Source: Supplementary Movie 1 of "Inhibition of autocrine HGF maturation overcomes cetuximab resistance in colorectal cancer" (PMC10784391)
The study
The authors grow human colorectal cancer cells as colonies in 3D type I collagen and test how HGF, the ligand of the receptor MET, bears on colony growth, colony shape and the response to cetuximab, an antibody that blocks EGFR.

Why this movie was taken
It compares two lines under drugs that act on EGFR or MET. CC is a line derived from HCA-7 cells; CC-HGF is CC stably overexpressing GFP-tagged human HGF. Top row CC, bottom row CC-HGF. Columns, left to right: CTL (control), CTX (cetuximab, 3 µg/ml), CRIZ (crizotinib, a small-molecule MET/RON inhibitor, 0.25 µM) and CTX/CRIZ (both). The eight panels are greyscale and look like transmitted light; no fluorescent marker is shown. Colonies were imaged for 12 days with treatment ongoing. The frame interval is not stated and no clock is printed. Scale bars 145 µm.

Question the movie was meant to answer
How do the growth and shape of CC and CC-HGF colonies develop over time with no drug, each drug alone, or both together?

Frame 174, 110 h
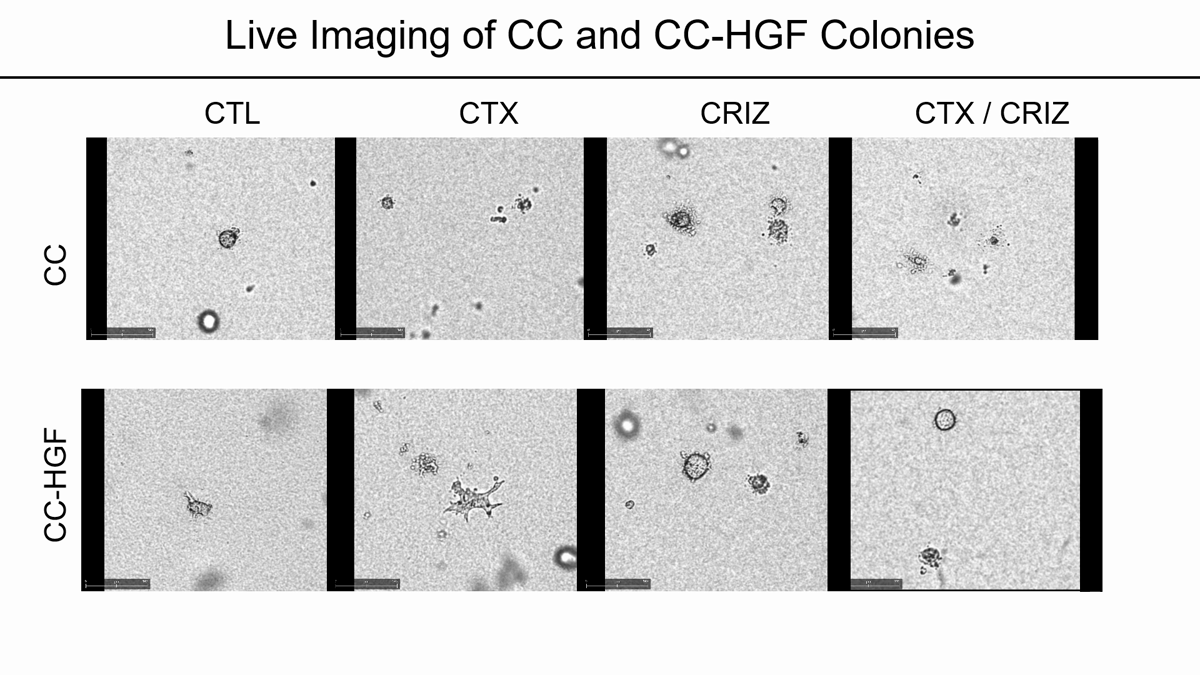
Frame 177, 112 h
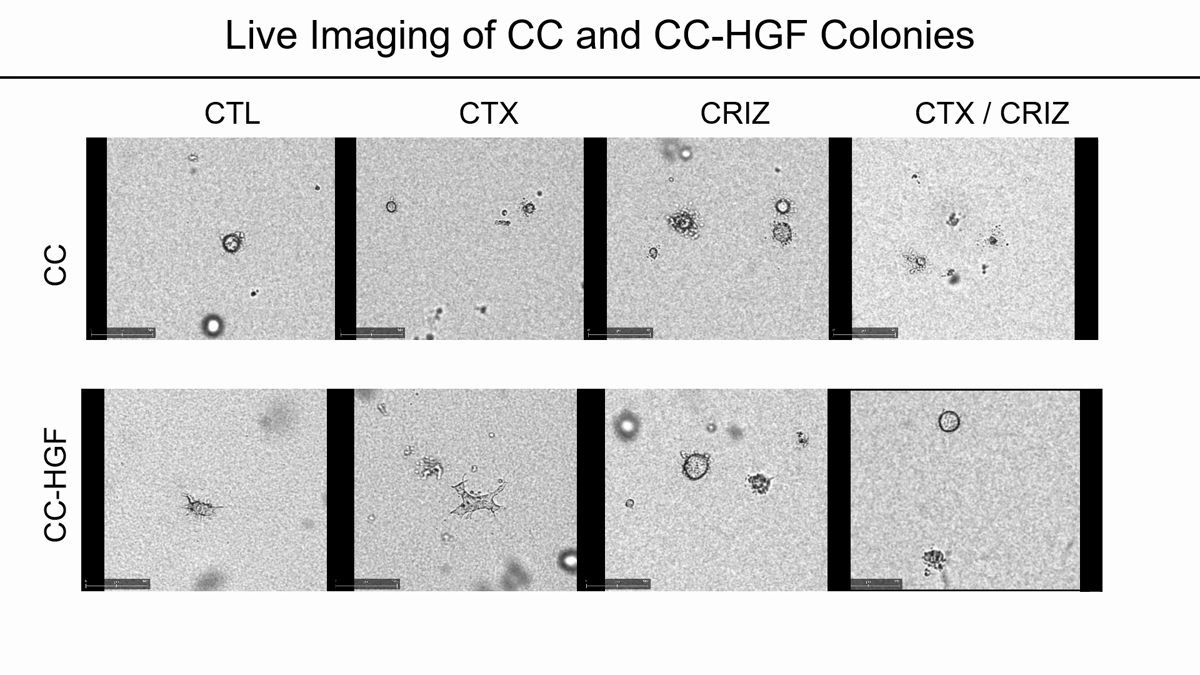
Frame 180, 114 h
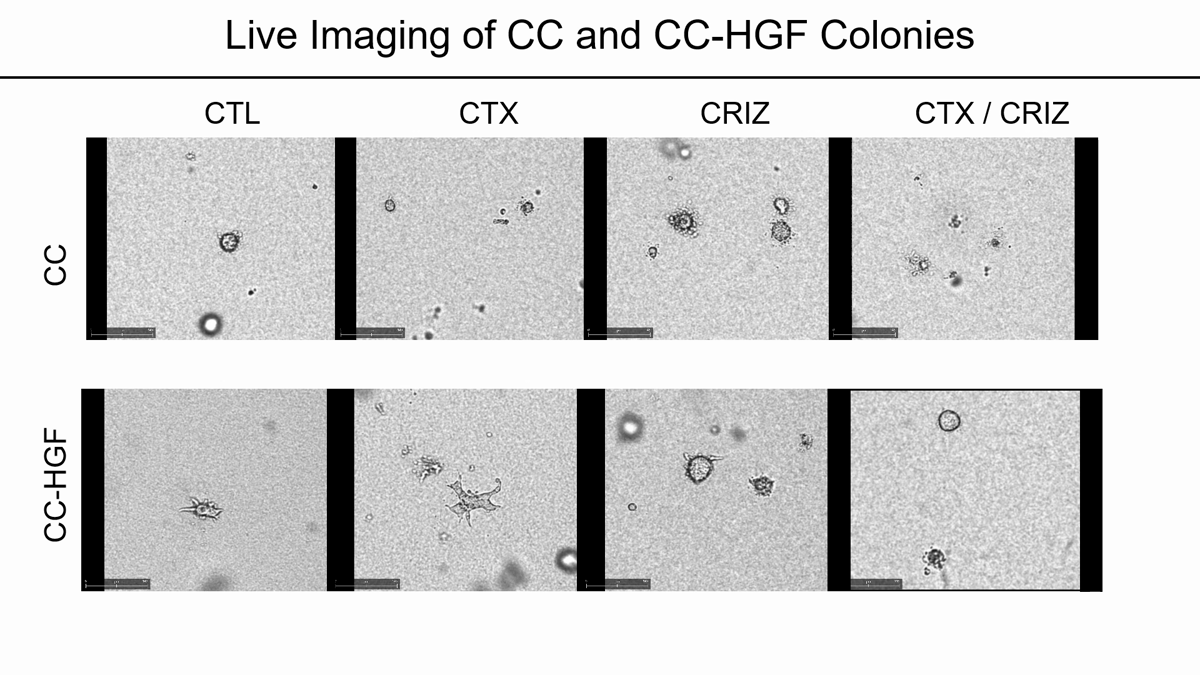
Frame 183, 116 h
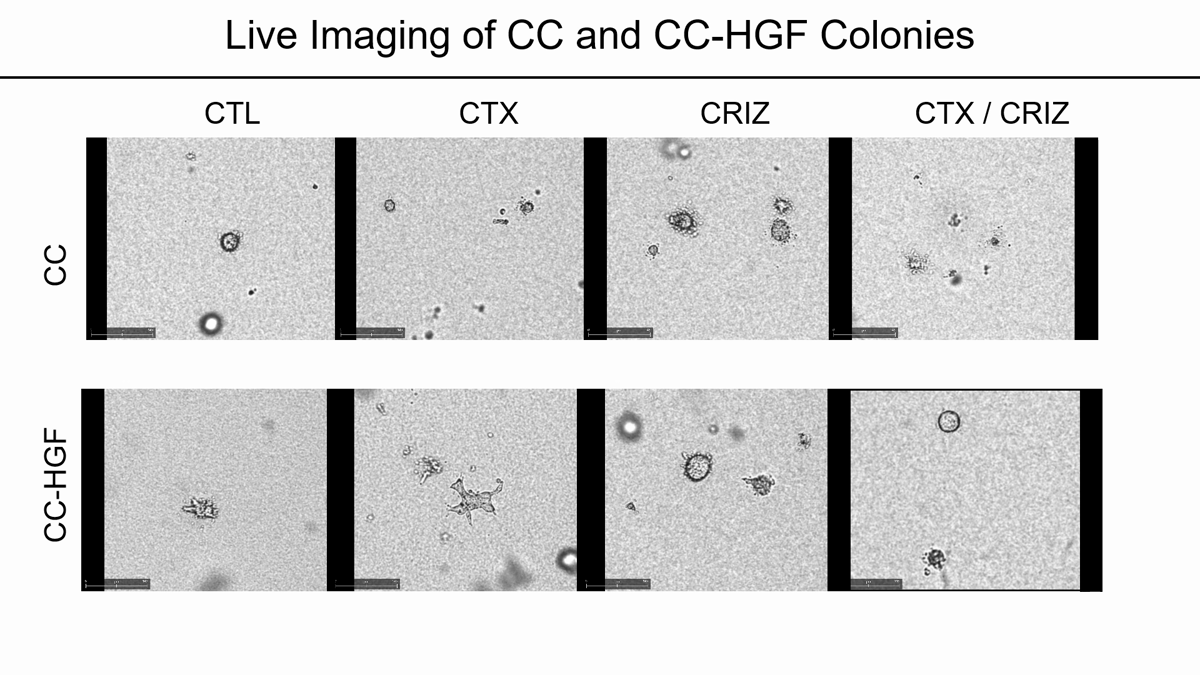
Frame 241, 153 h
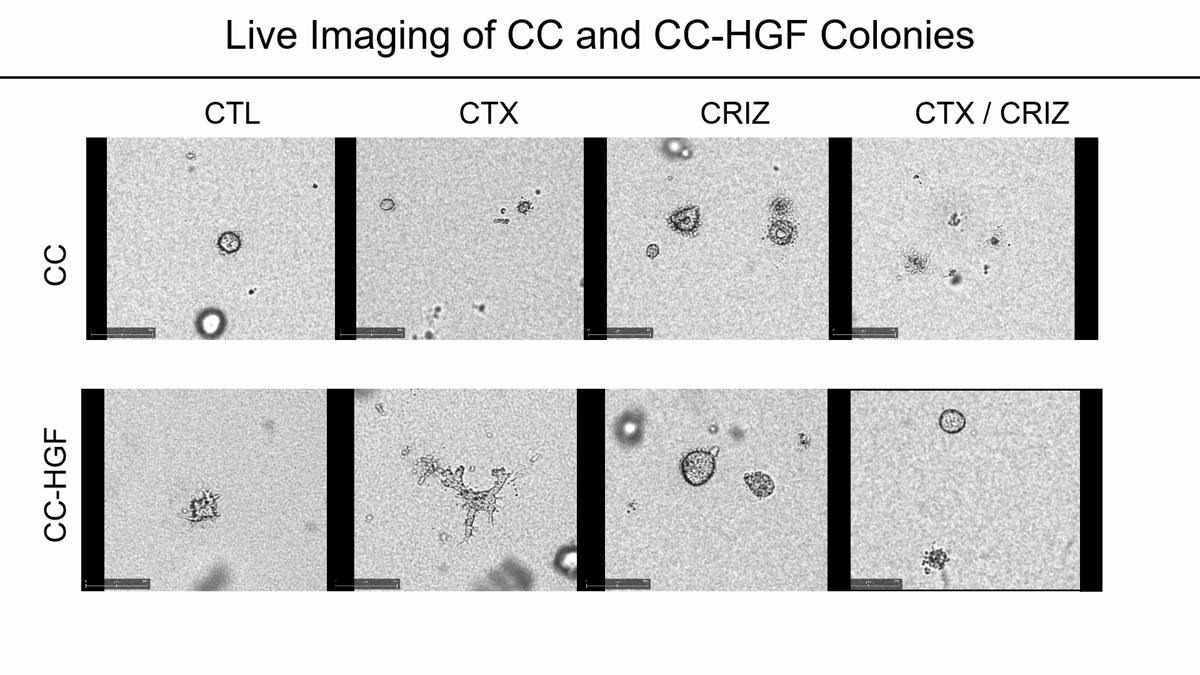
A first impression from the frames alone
CC-HGF branches earlier and more extensively with EGFR blocked than without drug. Seen: under cetuximab, lasting arms appear from about 94-99 h and become a broad network. The untreated colony stays compact with short spikes until a long process grows after about 226-240 h. Inference: EGFR signalling might favour compact epithelial growth and restrain HGF-driven invasion, so cetuximab could change form as well as fail to stop growth. The comparison is one in-focus colony against another. More starting cells nearby, merger with a neighbour and more local HGF could also explain it.

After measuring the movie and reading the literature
Cetuximab colony branches more, but population does not
In this movie the one fully tracked HGF-making colony under the EGFR-blocking antibody sends out long arms days before the one untreated colony, but the paper's own roundness measurements of many colonies look almost the same with and without the antibody, so the difference is most likely which colonies were filmed.

What cannot be tested comes first: this is one treated colony against one untreated colony, with no second movie and no test of cause.

HGF, acting through MET, makes these colorectal cancer colonies lose their hollow round form and push into collagen. The first reader saw that the HGF-making colony under cetuximab becomes a wide network days before the untreated one sends out a long process, and asked whether EGFR normally restrains this invasion.

For that pair (1 against 1) the difference is real. Both start compact, near 800 um2. Between 89 and 146 h the treated colony is less circular in 18 of 18 sampled frames at all five mask settings, while in the first 48 h its solidity shows no consistent difference. Its reach stays above 60 um from 86-96 h, against 156-179 h in the control. The contrast holds near equal area, and the arms precede both the fusion with a neighbour at about 146-159 h and the focus change at frames 177-180. Three things count against it. The control has thin spikes by 41-51 h, as early as the treated colony's first protrusion. Solidity between 48 and 89 h depends on the setting. After about 220 h masks break up, and late shape and area are unreliable.

The step to a drug effect is not supported. Of three treated colonies that can be followed, one forms the network; one is a compact cluster until joined and one stays rounded. The authors also plotted this comparison. In Figure 4D circularity of control and cetuximab colonies at day 7 or 8 overlaps widely, medians about 0.64 and 0.63 by eye, while crizotinib moves it to about 0.83. Other source data are mixed. Average colony area is about equal in Figures S5 and S8E but somewhat higher with cetuximab in S8B and S10C, without a marked difference. Phospho-MET is not visibly raised in Figure 4B but looks slightly higher, with total MET, in Figure 5C. My reading, about 75% likely and inferred, is two colonies drawn from one broad shape distribution, with crowding and merger adding to the treated one's later breadth.

The general idea has precedent: in A431 cells given HGF and EGF, cetuximab increased Matrigel invasion through AKT (PMC3898114). I found no report for colony branching in collagen. What stays open is narrow: circularity is not arm number or onset time, and an effect on a minority of colonies could hide in the low tail. I put that at 6%. Figure 4C, taken from these panels, should not be read as showing that cetuximab changes the form of HGF-driven colonies.

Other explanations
1) EGFR signalling restrains HGF-driven invasion, so cetuximab adds branching. About 12%. For: matched-area difference in this pair; A431 precedent (PMC3898114); pMET, with total MET, slightly stronger with CTX in Fig 5C (by eye). Against: overlapping circularity; pMET not visibly raised with CTX in CC-HGF in Fig 4B or clearly in Fig 7F; two CTX colonies without arms.
2) Local density, shared HGF or a neighbour. About 30% as contributor, not exclusive with chance. For: roughly eight objects in the CTX field at frame 1 against about three in CTL; fusion at about 146-159 h. Against: arms and reach over 60 um by 86-96 h precede contact, so merger explains later breadth, not onset.
3) Faster growth of this colony. About 20% as contributor. Start areas 810 (CTL) and 781 um2 (CTX); CTX larger by 51 h (2,041 against 1,303). Against as sole cause: shape differs at equal area.
4) Focus or display. About 5% as sole cause: CTX arms exist before frames 177-180. CTL processes out of plane could still be missed (inference).

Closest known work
PMC10784391 (source, opened): same cells, drug and gel; population circularity plotted with no evident CTL/CTX difference; onset and arm number not scored.
PMC3898114 (opened), nearest outside paper: cetuximab on A431 cells given HGF and EGF significantly increased Matrigel invasion, reversed by an AKT inhibitor. Same: cetuximab plus active MET giving more invasion. Differs: A431, 43 h chamber assay, added ligands, no colony branching. Left as new: only branching onset or arm number of HGF-making CRC colonies in collagen, which this movie shows for one pair and cannot establish.
PMC3441651 (opened): HGF rescues growth and 3D morphogenesis of EGFR-inhibited mammary cells; rescue, not enhancement.
PMC6407678 (opened in part): CC cystic, SC spiky and resistant; no cetuximab-induced branching in passages read.
PMC4013599 (abstract only): cetuximab-induced MET activation in Caco-2.
PMC3805532 (abstract opening only): title reports gefitinib inhibiting the invasive phenotype of MET-amplified lung cells, the opposite direction.

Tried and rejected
The CTX tracks in checks followed the wrong object (mask caught the scale bar or nearby objects) and are discarded. A check follows the right colony up to about frame 290, then loses dim parts. A check repeated it at five settings. My first draft said the shape sign held at 6 MAD from frame 121 on and that the CTX colony ended nearly three times larger; neither survived (frame 361 reverses in circularity; late area ratio runs 0.2-2.2), and both are withdrawn. It also said area was equal in both arms; that holds for S5 and S8E, not S8B and S10C. Merger as cause of onset rejected: arms precede contact. Frame 177-180 change as cause rejected. Six of seven searches gave no direct report of EGFR blockade increasing HGF-driven colony branching in collagen.

